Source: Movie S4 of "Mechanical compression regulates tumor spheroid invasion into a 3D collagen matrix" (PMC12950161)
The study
The authors modified a Transwell assay to put a constant compressive load on spheroids embedded in a 3D collagen matrix (3.5 mg/ml type I collagen), and followed single cells in spheroids of malignant breast tumor cells (MDA-MB-231) and non-tumorigenic breast epithelial cells (MCF10A), with and without load.

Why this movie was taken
It is the compressed condition for MDA-MB-231; a companion movie shows an uncompressed spheroid. A weighted insert presses the spheroid (about 200 µm across) into a well 115 µm deep, a strain of about 40%. The spheroid mixes EGFP-expressing and unlabelled MDA-MB-231 cells at 1:20, so only the labelled minority is visible (green). Single panel, epifluorescence, 20X objective, focused on the middle plane of the spheroid, so out-of-focus cells look blurred. One frame every 10 min for 16 h; the printed clock is hours:minutes, and 00:00 is the start of imaging, about 2 h after the collagen polymerized. No scale bar is visible in the frames seen.

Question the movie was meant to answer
How do individual labelled cells behave over 16 h in a spheroid held under constant compression?

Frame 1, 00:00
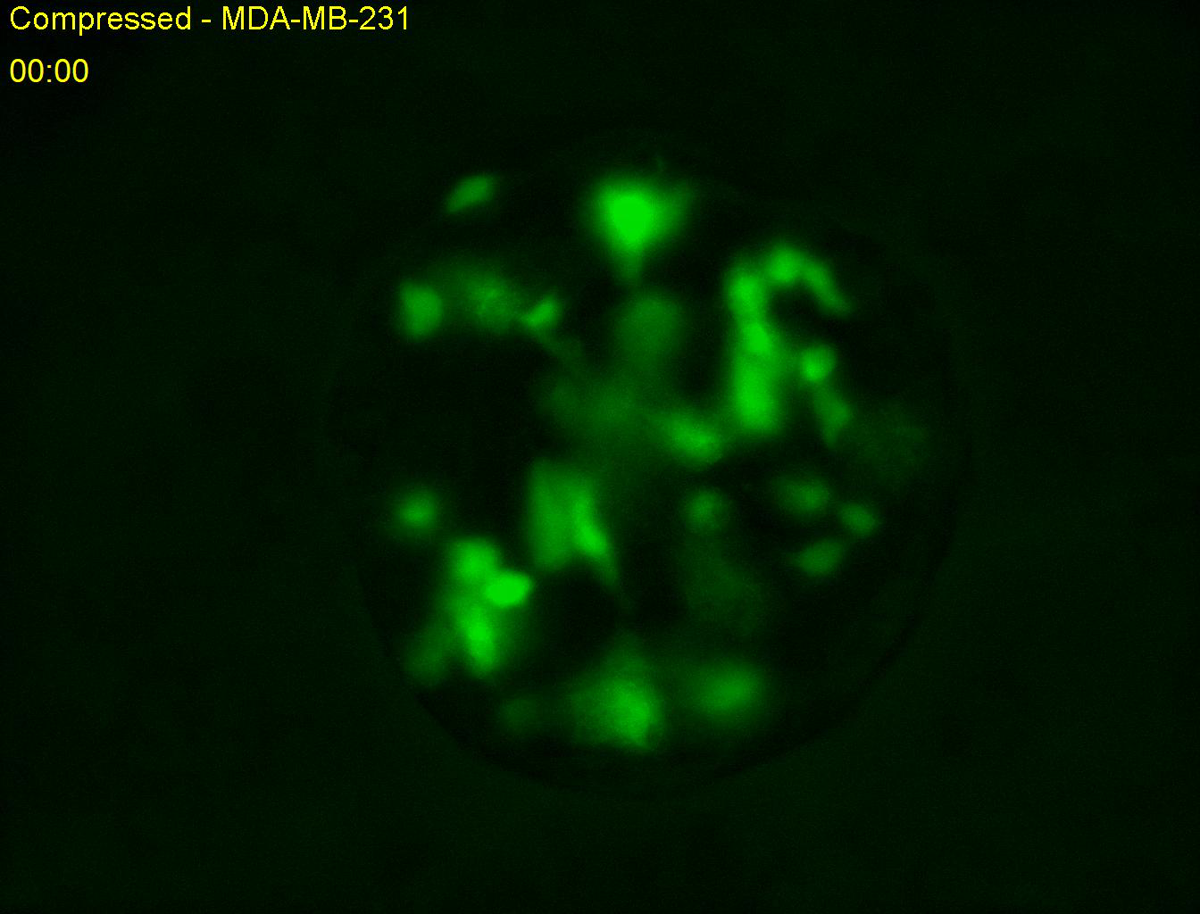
The spheroid is a packed mass of MDA-MB-231 cells, a triple-negative, mesenchymal-like breast cancer line, held in collagen I and pressed by a constant load. In other work these cells make little E-cadherin and bind one another weakly, so they can slide past neighbours. They move by actin-driven protrusion and actomyosin contraction, and enter collagen by squeezing through or digesting it. Flattening by about 40% should crowd cells, deform nuclei and load the cortex; the question is whether this stalls movement or stimulates it. EGFP fills the cytoplasm of about one cell in twenty, so it reports the shape and position of individual cells, while the dark regions inside the spheroid are mostly unlabelled neighbours.

At the start, labelled cells lie throughout the spheroid, within its faint round border, and none has clearly entered the collagen, though a spindle-shaped cell sits at the rim. Shapes are mixed: some cells are compact and rounded, while others are elongated or taper to a thin process, suggesting polarity but not yet proving motility. Several labelled cells touch in chains or clumps, perhaps sisters or chance neighbours. Diffuse cells probably lie above or below the focal plane, so their apparent size is unreliable.

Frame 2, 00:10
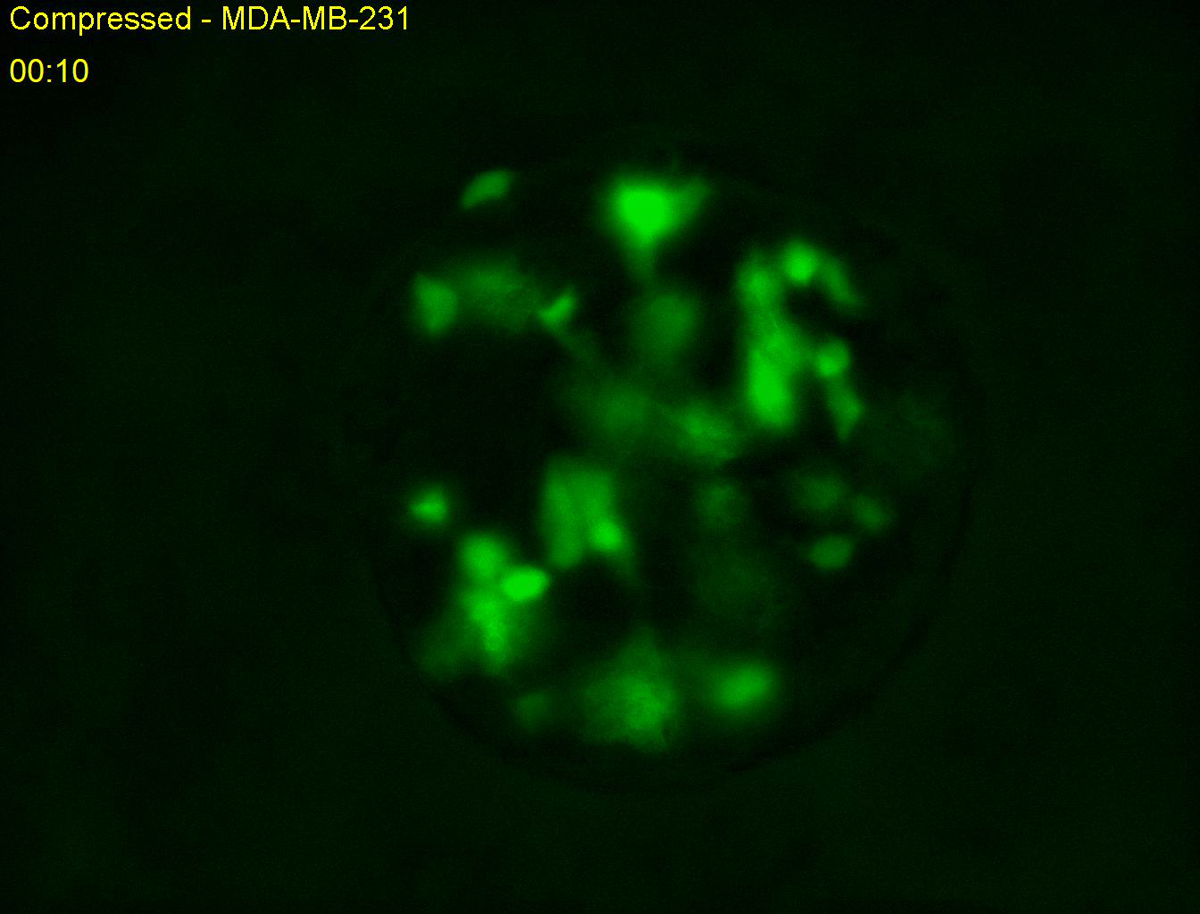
Individual cells are remodelling their shapes within ten minutes, but there is no clear sign yet that they are trading places. Nearly all labelled cells and the spheroid border shift together by about the same small amount, so this is movement of the whole spheroid or the stage, not migration.

Against that common shift, the bright elongated cell in the central pair gathers its cytoplasm into a compact body, leaving a fainter tapering tail. In the upper chain, one cell becomes rounder and more distinct from its spindle-shaped neighbour, and a small cell near the opposite rim from the clump changes from tapered to oval. Changes this fast fit actin turnover and actomyosin contraction pulling in processes, so the cortex probably stays active under load. Small changes in focus could account for some of the apparent rounding. No labelled cell has clearly entered the collagen, and the rim spindle keeps its place relative to the border.

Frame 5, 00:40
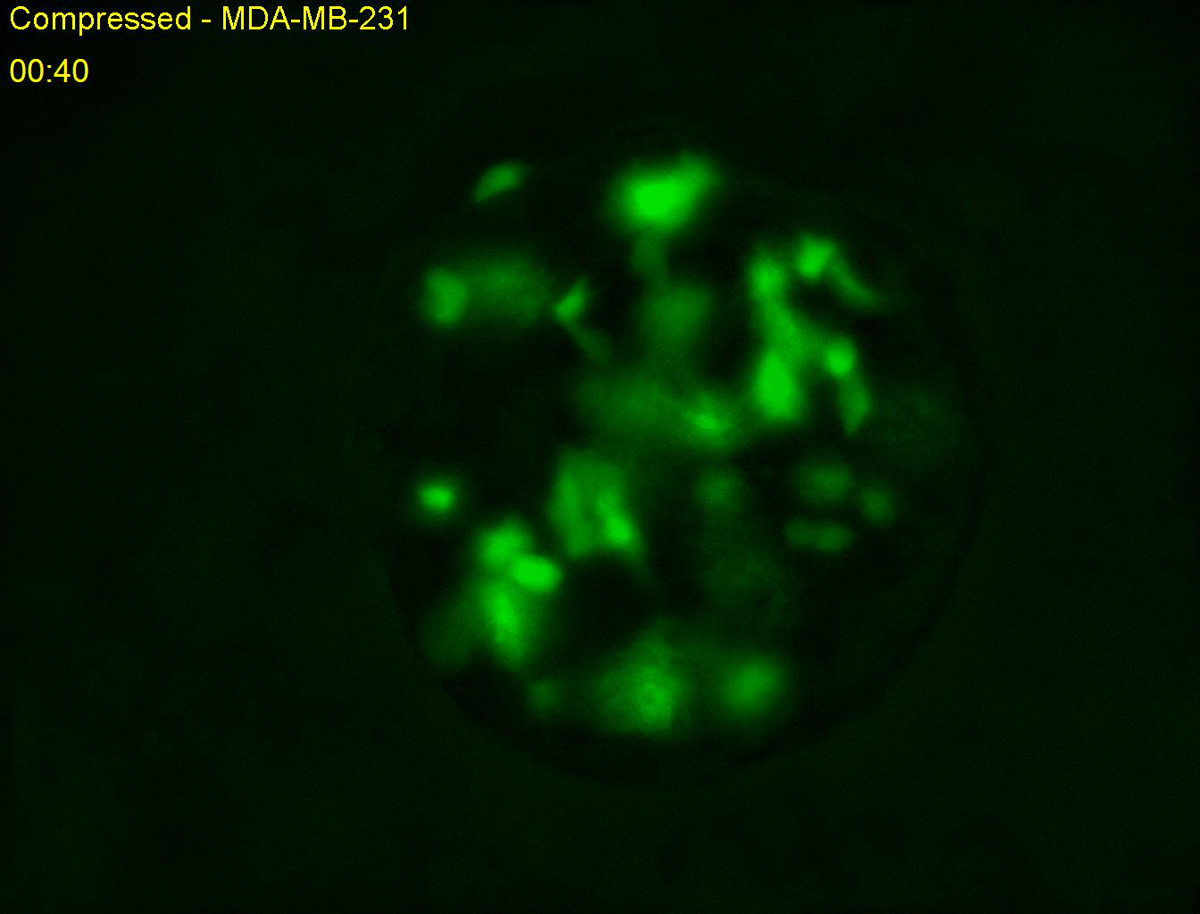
Labelled cells are now extending as well as retracting, so the cortex under load stays able to protrude. The clearest case is the small cell near the rim that had just become oval: it sends a thin process toward the spheroid interior, and within another ten minutes cytoplasm has filled it, leaving a two-lobed cell with a narrow waist. A process that forms first and then fills suggests actin-driven protrusion, with contraction pushing cytoplasm forward, perhaps through a gap between unlabelled neighbours. Division is less likely, since no rounded mitotic stage precedes it.

The compact cell of the central pair stretches out again along its partner, so its earlier rounding was temporary. The bright cell near the rim fills its process on one side while its inward stalk fades and nearly detaches, as if shifting its polarity, although the stalk could be another cell or leaving focus.

Apart from the shared drift, most cell bodies keep their neighbours, and none has clearly entered the collagen: shape is changing faster than position.

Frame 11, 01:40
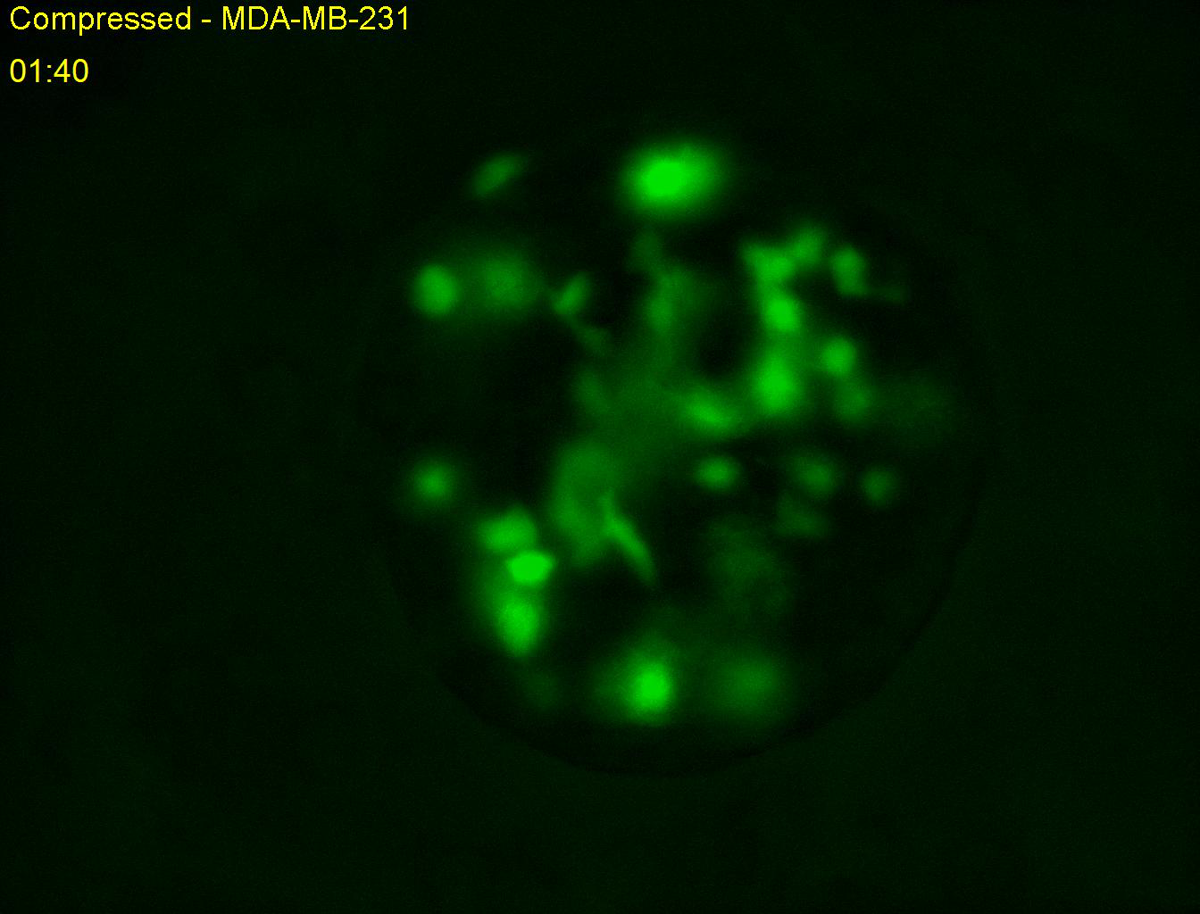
Labelled cells are now starting to shift past their neighbours as well as reshape, so compression has not locked them in place. In the central pair, the bright cell narrows into a slender spindle and advances along its partner toward the spheroid edge, against the small shared drift. Weak adhesion between these cells, with actin-driven extension at the front and contraction behind, would allow such sliding, probably through a narrow gap between unlabelled neighbours.

The two-lobed cell fills in its waist and becomes one irregular, dimmer body, supporting a reversible squeeze by a single cell rather than division. In the upper chain, the spindle gathers its cytoplasm into a compact body, leaving a faint process toward the rim, while a rounded cell becomes distinct farther along the chain.

Some cells sharpen as others blur, so part of this may be movement in depth. No labelled cell has clearly entered the collagen.

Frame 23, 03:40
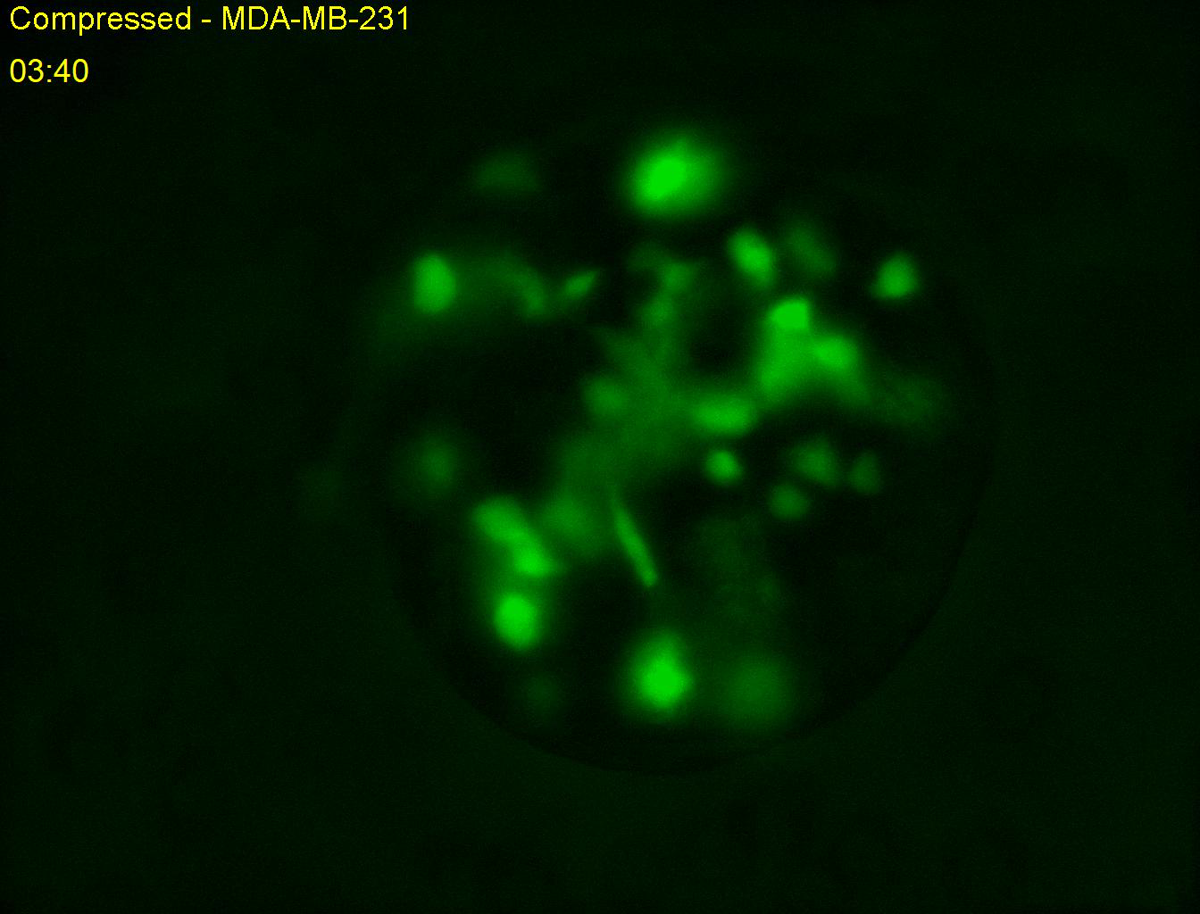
Labelled cells can now move their whole bodies within the loaded spheroid, not just reshape. The clearest case is in the upper chain: the cell with a faint process toward the rim pours its cytoplasm along it, passes through a crescent shape, and within about an hour is compact again roughly one body length closer to the border. This corrects my last note: that process was probably its leading end, not a remnant. Protrusion first, then contraction bringing the body forward, fits actomyosin-driven migration. Its former neighbours also separate, consistent with weak adhesion.

The central spindle, by contrast, stays slender and slows, its front gaining only about 4 µm in two hours as its partner pulls away or leaves focus, so motility is intermittent and differs between cells. In the clump, a compact cell abruptly elongates against its neighbour.

The rim spindle blurs, probably moving in depth. Across the spheroid from the upper chain, a faint patch appears at the rim from about 02:50 and sits just outside the border by 03:30. By 03:40 a faint band runs from it along the rim to a blurred pair of labelled cells, so it is probably the tip of a long protrusion probing the collagen, sent by one of that pair.

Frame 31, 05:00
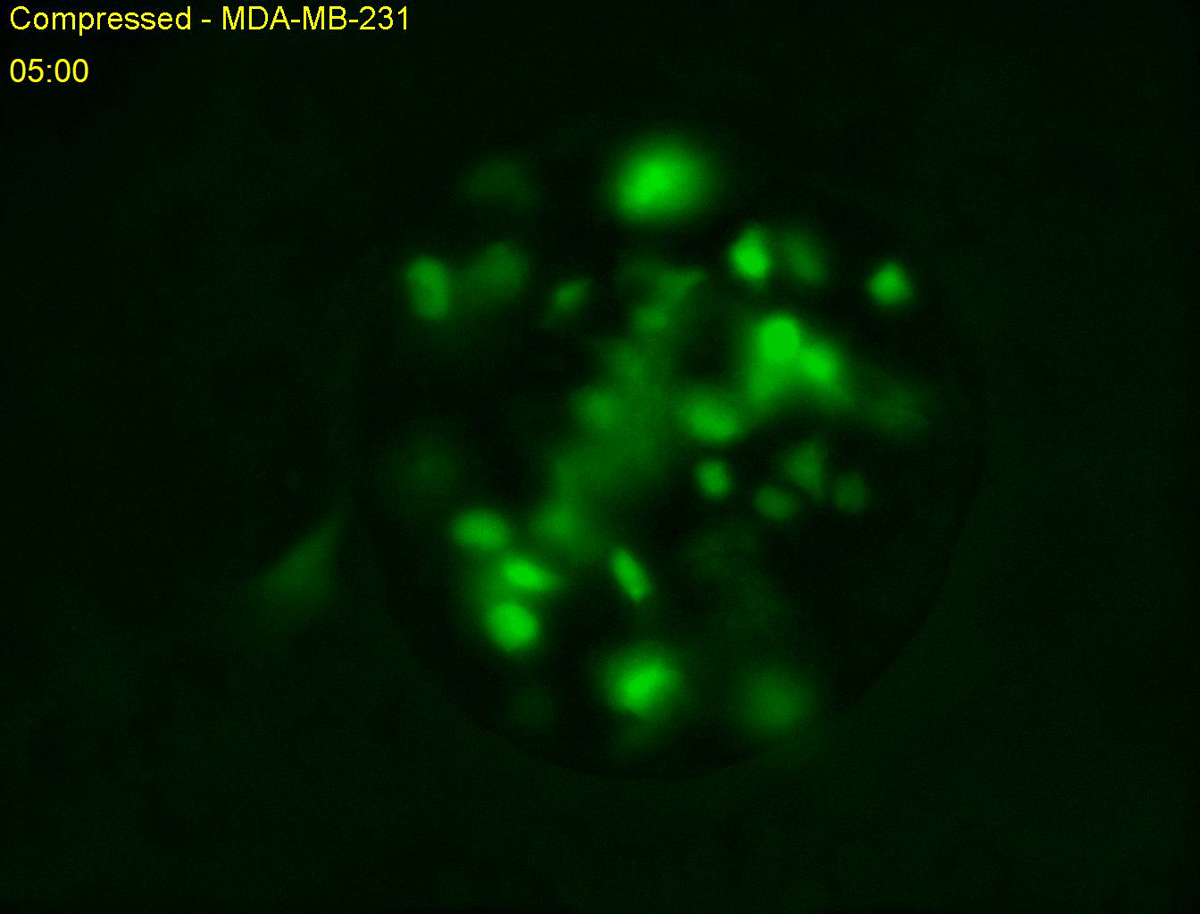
A labelled cell has now left the spheroid, so load does not prevent escape, at least for this cell. It comes from the blurred pair across the spheroid from the upper chain, and its protrusion's far end is the patch I noted outside the border, so the tip crossed about an hour before the body. Cytoplasm pours out of the pair into a drawn-out body along the rim, gathers at the border by 04:30, then shifts outside within about 20 minutes, finishing as a wedge, broad end outward and thin tail toward the spheroid. A long protrusion followed by a quick body transfer fits actomyosin pulling on collagen, with the nucleus perhaps slipping through a tight gap. Because the cell is blurred, it may be following a gel surface above or below the middle plane; matrix digestion cannot be judged.

Inside, a clump cell extends a point outward, then rounds up apart from its neighbour. The central spindle shortens and thickens mostly by drawing in its rear while its front holds, a contraction that brings the body forward, though tilting could contribute. Most other cells keep their neighbours.

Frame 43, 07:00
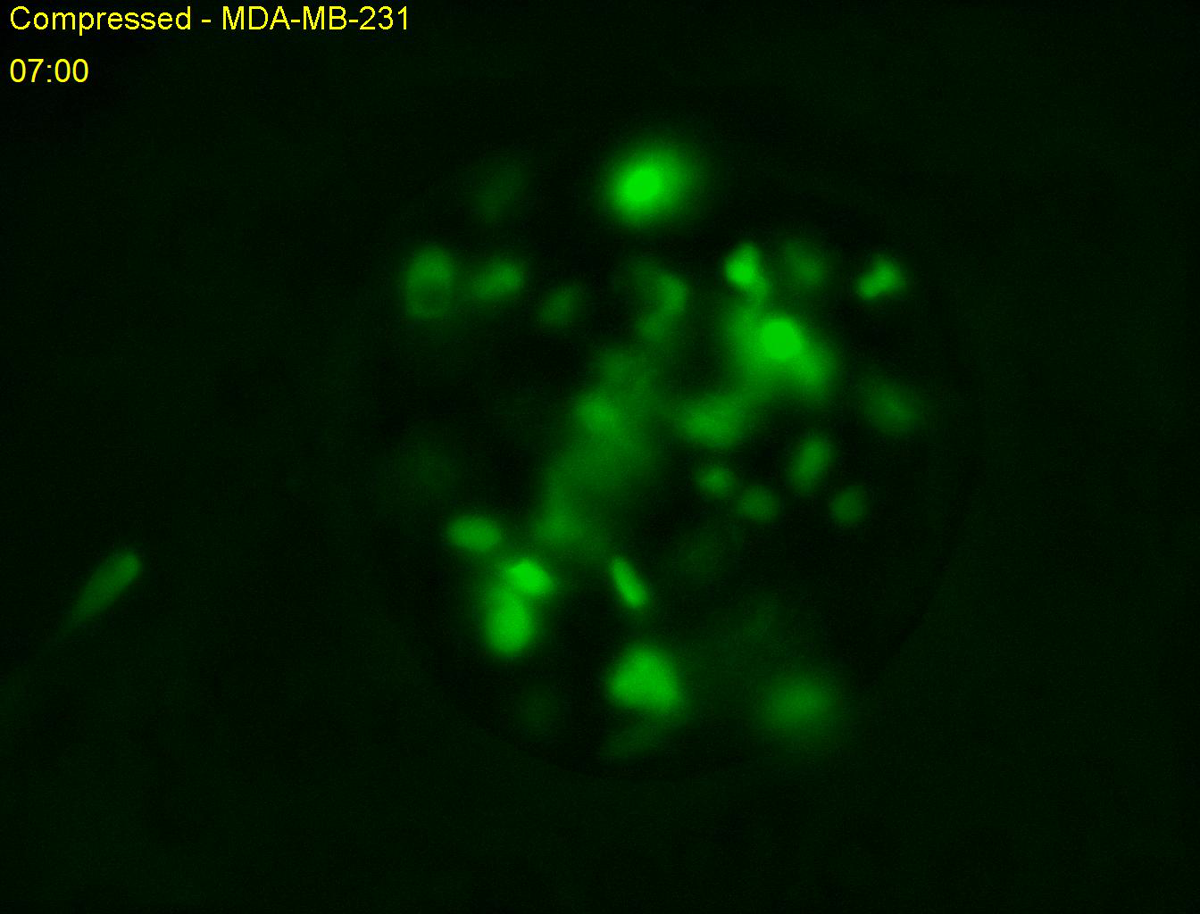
The escaped cell is now invading the collagen by mesenchymal-style migration, while the labelled cells still inside mostly reshape in place. Over the first hour it draws out into a long spindle, its front reaching outward while its rear stays near the spheroid. By 06:20 its body bulges midway along, trailing a thin tail to the rim; the tail then pulls in, leaving by 07:00 a blunt-backed body behind a slender outward process. This sequence fits adhesion and traction at the front followed by actomyosin contraction and rear release. The body covers about a third of the spheroid's width in two hours, roughly 0.5 µm/min if that width is near 200 µm. The cell also sharpens, so it is now near the middle plane, making my gel-surface idea less likely here.

Inside, a cell near the rim extends a short process inward after 06:20. Another forms a ring around a dark centre, perhaps a vacuole or an unlabelled neighbour it is wrapping. Most others keep their neighbours, so escape remains exceptional among labelled cells.

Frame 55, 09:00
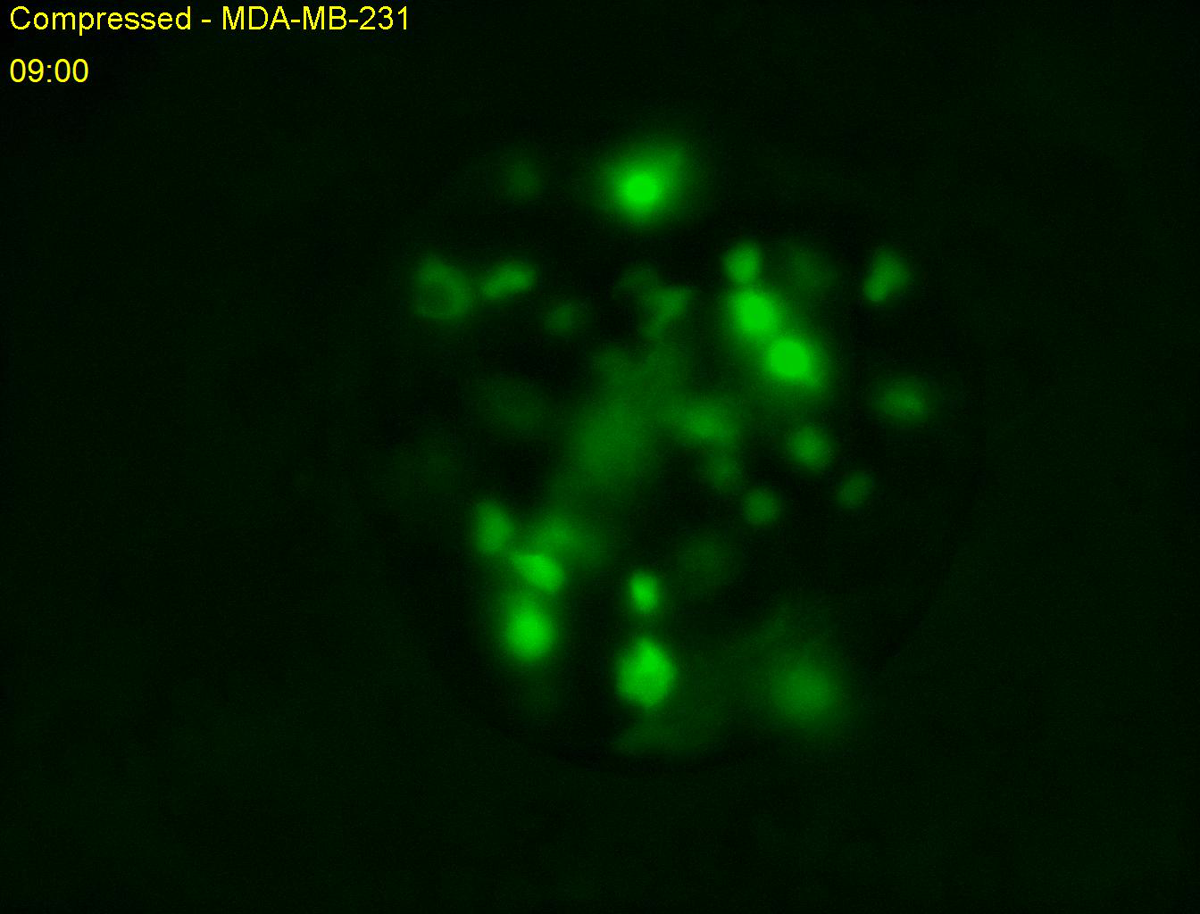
The escaped cell keeps migrating in the collagen until it leaves the field, but it briefly protrudes from both ends, while the labelled cells inside the loaded spheroid mostly contract and reshape. At 07:00 its back is blunt; from 07:10 to 07:40, as most of its cytoplasm moves farther out, a new thin process with a small fan-like tip grows about 40 µm from its rear back toward the spheroid. That process collapses into the body by 08:00, the rear draws out once more, and the cell is gone by 08:40. A rear that re-extends and then collapses suggests two competing fronts, with the outward one winning; aligned collagen or an opened track could guide both, though neither is visible.

Inside, the wedge-shaped cell near the rim briefly broadens, narrows by 08:00 into a column brightest at its rimward end, and is compact and lumpy by 09:00. Actomyosin contraction probably drives this, perhaps with blebbing; an overlapping second cell could explain the two-part stage. The slender cell just interior to it also shortens and rounds.

In the bright chain, one elongated mass resolves into two rounded bodies over about an hour. Division is possible, but neighbours separating or coming into focus seems likelier at this slow pace. No second labelled cell clearly leaves.

